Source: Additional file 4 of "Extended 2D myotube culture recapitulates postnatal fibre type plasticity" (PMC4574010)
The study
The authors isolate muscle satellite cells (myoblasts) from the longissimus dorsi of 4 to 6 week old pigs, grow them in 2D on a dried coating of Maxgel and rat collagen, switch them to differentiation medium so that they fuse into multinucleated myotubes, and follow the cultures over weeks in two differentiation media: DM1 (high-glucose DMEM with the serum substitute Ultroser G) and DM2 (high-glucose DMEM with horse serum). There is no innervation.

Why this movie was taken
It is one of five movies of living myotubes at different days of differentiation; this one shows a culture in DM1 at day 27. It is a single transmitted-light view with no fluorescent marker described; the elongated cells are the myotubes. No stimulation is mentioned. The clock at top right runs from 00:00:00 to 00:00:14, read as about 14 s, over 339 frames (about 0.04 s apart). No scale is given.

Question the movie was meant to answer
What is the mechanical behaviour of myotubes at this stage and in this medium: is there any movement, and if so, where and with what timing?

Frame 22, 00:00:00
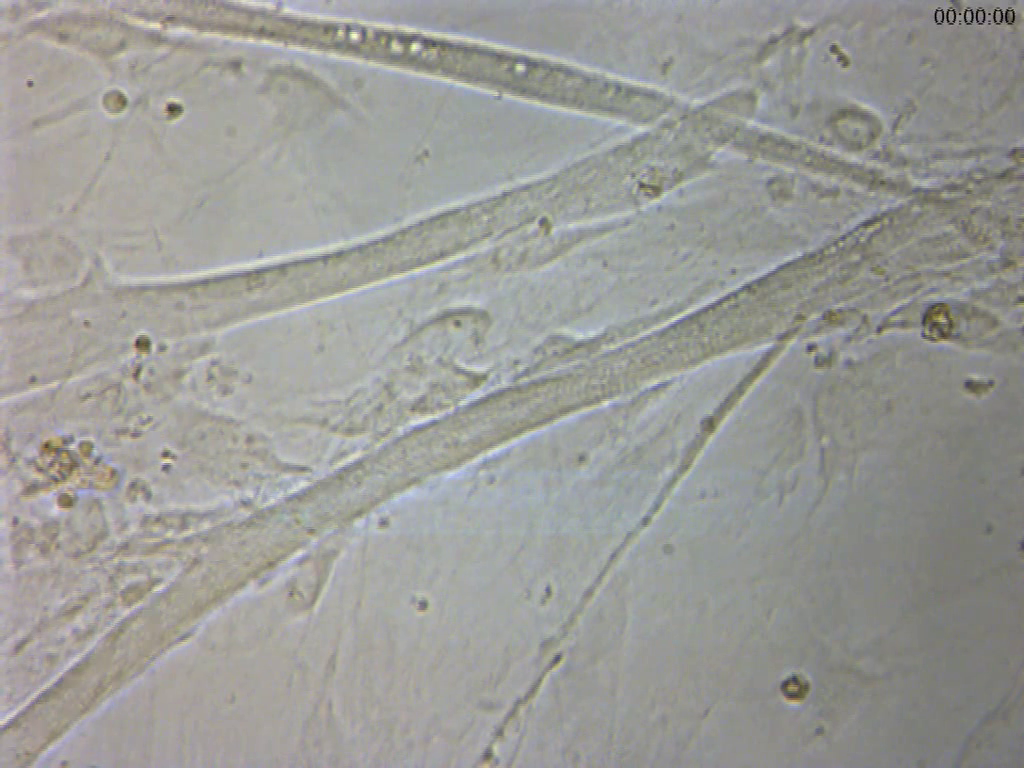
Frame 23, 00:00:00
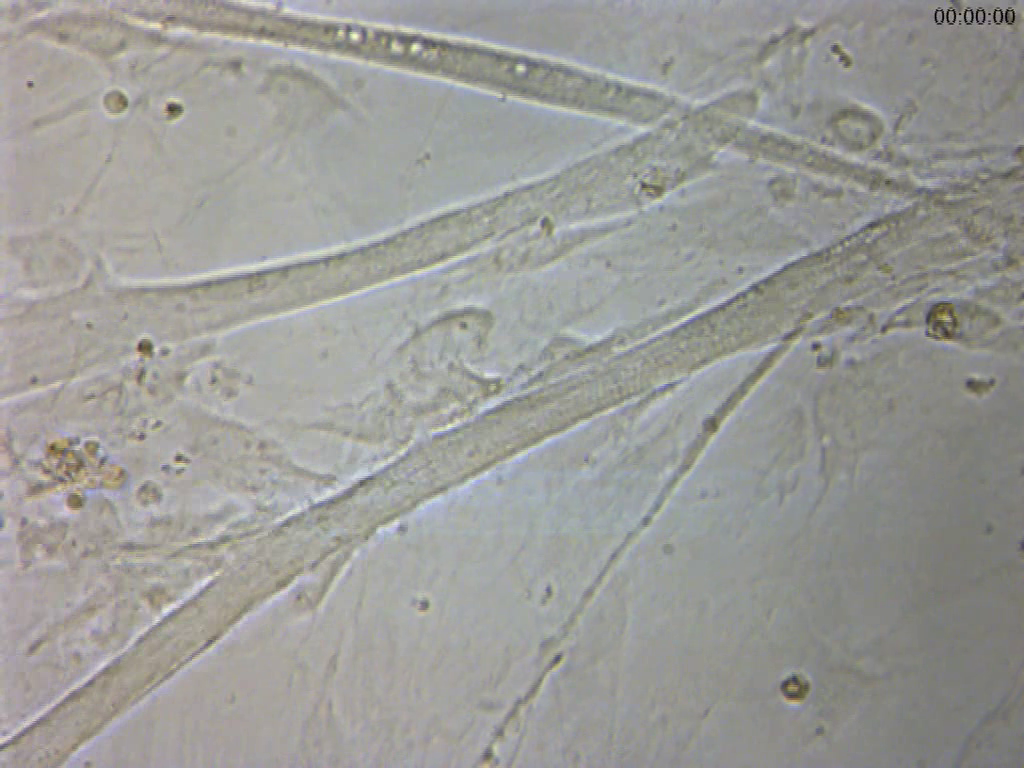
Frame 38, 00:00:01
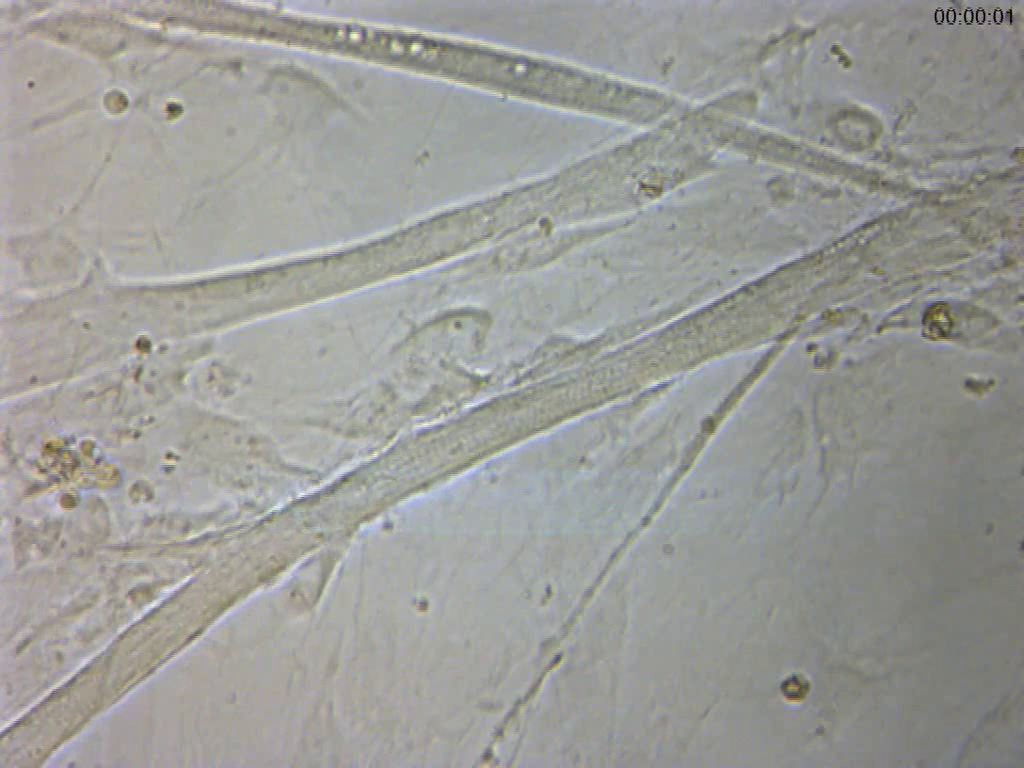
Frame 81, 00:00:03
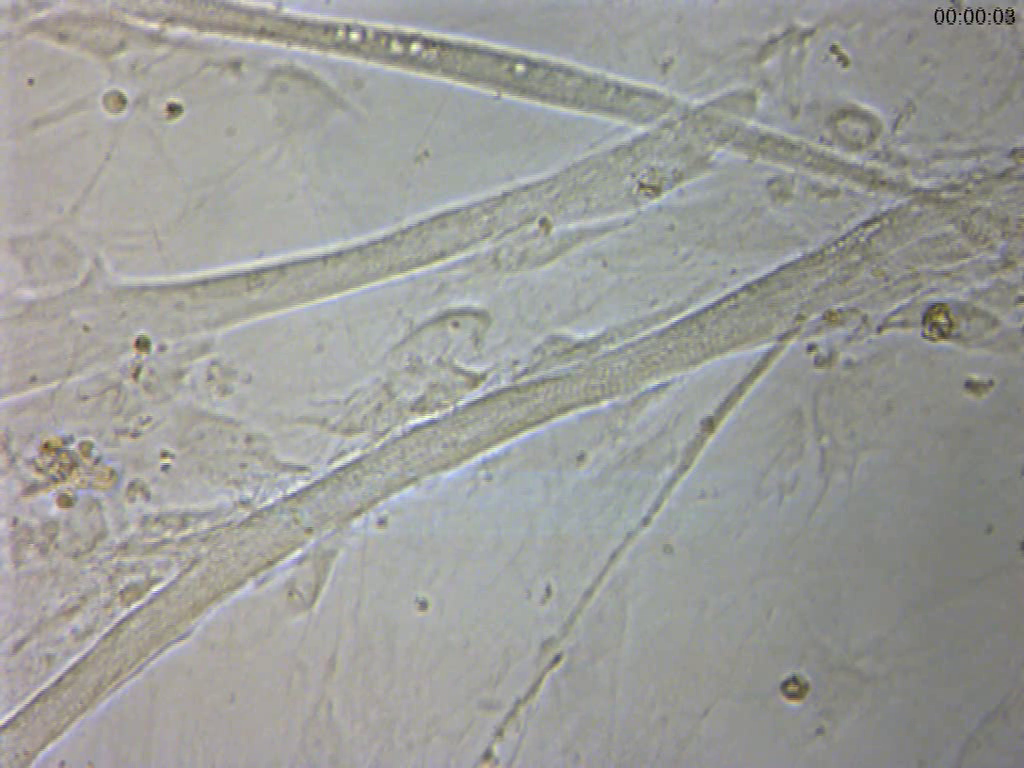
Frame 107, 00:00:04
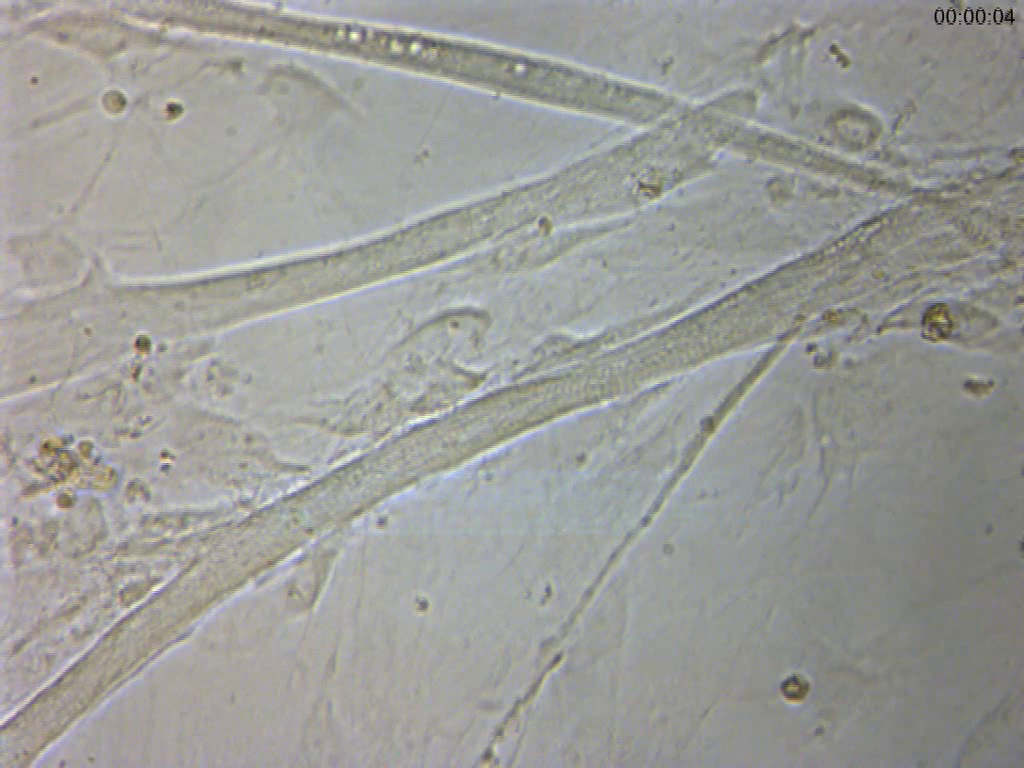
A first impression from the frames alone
One non-innervated syncytium fires four near-identical contractions at about 3.6, 4.0 and 3.6 s, and size does not follow the preceding interval. Frames show four pulls starting near frames 21, 107, 205 and 292. Their travel is almost the same, including the third, which follows the longest pause. This resembles an all-or-none output paced by a slow process within the cell. If gradual refilling of calcium stores limited release, a longer pause might be expected to give a larger pull, although refilling could already be complete by 3.6 s. Established knowledge: aneural rat myotubes can contract with spontaneous action potentials [PMC5095645]. The pacemaker and its location are inferred. Three intervals are too few to tell jitter from alternation.

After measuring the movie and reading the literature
A lone pig muscle cell twitches with constant size
One nerve-free cultured pig muscle cell twitches four times in 14 seconds with nearly the same size, although one pause is about half a second longer, which looks like the ordinary spontaneous twitching already known in cultured muscle.

What the movie cannot test comes first: there is no voltage, calcium, force or drug record, and only four twitches (three intervals) of one myotube. Cause and pacemaker are therefore inference.

What is seen is clear. One bowed myotube in a nerve-free pig culture at day 27 twitches four times. Half-rise falls at frames 22.5, 107.8, 206.5 and 293.3, giving 3.55, 4.11 and 3.62 s at the stamped 24 frames per second. Timing is good to about 0.1 s, so the longer pause is real if playback is true. Adjacent debris moves 8.06, 7.84, 7.99 and 7.99 px; the tube at x=620 moves 10.44, 10.46, 10.35 and 10.34 px. The pull after the longest pause is 0.985-1.04 of its neighbours in five windows. The background stays still and the cycles are not copies. Towards the right end the fourth pull is about 6% smaller, and at the most mobile lower-left end, flow estimates scatter too much to judge size.

The likely explanation is ordinary: each twitch is a whole-cell excitation, as in spontaneous action potentials of aneural rat and mouse myotubes. But the tube is nearly straight at peak, so geometry may cap travel, and a pause of 3.6 s may simply suffice for recovery.

Sister movies extend the test in two of four cases. At day 8, 30 intervals (mean 1.05 s) give a log-log slope of size on pause of -0.02 (95% CI -0.20 to 0.22); at day 9, ten intervals give -0.12 and 0.03, with wide limits. Strong dependence is thus excluded at day 8, weak dependence is not. Both are in the other medium. Day 4 has poor size traces, one leaning positive (rho 0.42, p 0.26) and one negative, and day 60 refreshes too rarely. At day 4, two regions of one field beat at 0.89 and 3.4 Hz, against an external drive.

Where the rhythm starts is unknown. At day 8 two separate-looking tubes move in step, so coupling, hidden fusion or passive tugging could put the source outside the visible cell. Part-way frames at day 27 show no orderly spread along the tube, and one site lagged in one of two. A single syncytium is assumed, not shown.

The source paper reports regular spontaneous contractions and cites this movie, without timing or size (figures 2-4). The nearest paper opened, PMC5095645, records the electrical counterpart in rat. What remains new is a small measurement in pig cells of a known behaviour. A several-minute record with calcium, voltage and force, and imposed short and long pauses, would settle it.

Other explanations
1) Mechanical ceiling: the tube is bowed at rest and nearly straight at peak (frames 107 v. 108), so travel can be capped though force varies. Not excluded; ~30% as a contributor. Alike relaxation argues weakly against. 
2) Pacemaker outside the visible cell: not excluded; ~15-20%. At day 8 two separate-looking tubes move in step (correlation up to 0.97 at zero lag, 0.09 s resolution), by coupling, fusion out of view or passive tugging. 
3) External vibration, flow or hidden stimulation: <3%. Background is still and the upper tube is only dragged by about 2 px; at day 4 two regions of one field run at 0.89 and 3.4 Hz. 
4) Dropped frames making the long pause: ~5%. Image updates continue through it, though at about 12 per second against about 16 in the neighbouring pauses by a rough noise threshold, which does not favour this reading but is not decisive; the stamped clock follows playback, not acquisition. 
5) Looped clip: excluded. 
6) Calcium-store pacing: not excluded; equal size only says stores, if limiting, had recovered.

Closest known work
Nearest: PMC5095645 (opened, passages): aneural rat myotubes contract spontaneously with spontaneous action potentials; same kind of event recorded electrically; differs in species, and no twitch size against pause in the passages read. 
PMC6190753 (opened, passages): mouse myotubes; cites nerve-free contraction from spontaneous calcium and voltage changes and nicotinic receptor opening; synchronised spikes at day 31 (15.8 Hz in one record); no twitch size. 
PMC4574010 (source, opened): reports regular spontaneous contraction, unmeasured. 
PMC4672046 (abstract only): spontaneous contraction and action potentials in human stem-cell-derived myotubes. 
Left as new: only the measured twitch timing and size in pig myotubes, and its lack of strong dependence on the pause. Regular fibrillation of denervated muscle is established knowledge; the search found no open paper measuring it.

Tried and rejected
Vertical displacement locked in about 2 px steps (line structure of the video), so horizontal travel was used. Dense flow at lower left differed between events (for example 17.6, 31.7, 17.4, 28.0 px at one site); taken as aperture or matching error, which means equality of size is not established at the most mobile end. Its masked mean also varied (15.7, 17.6, 15.5, 17.1 px). Peak picking split the fast day-4 rhythm, so a spectrum was used. Day-4 size traces (one with a false zero) and day 60 not used. First tracking script failed. A late per-site timing check found no orderly spread along the tube.

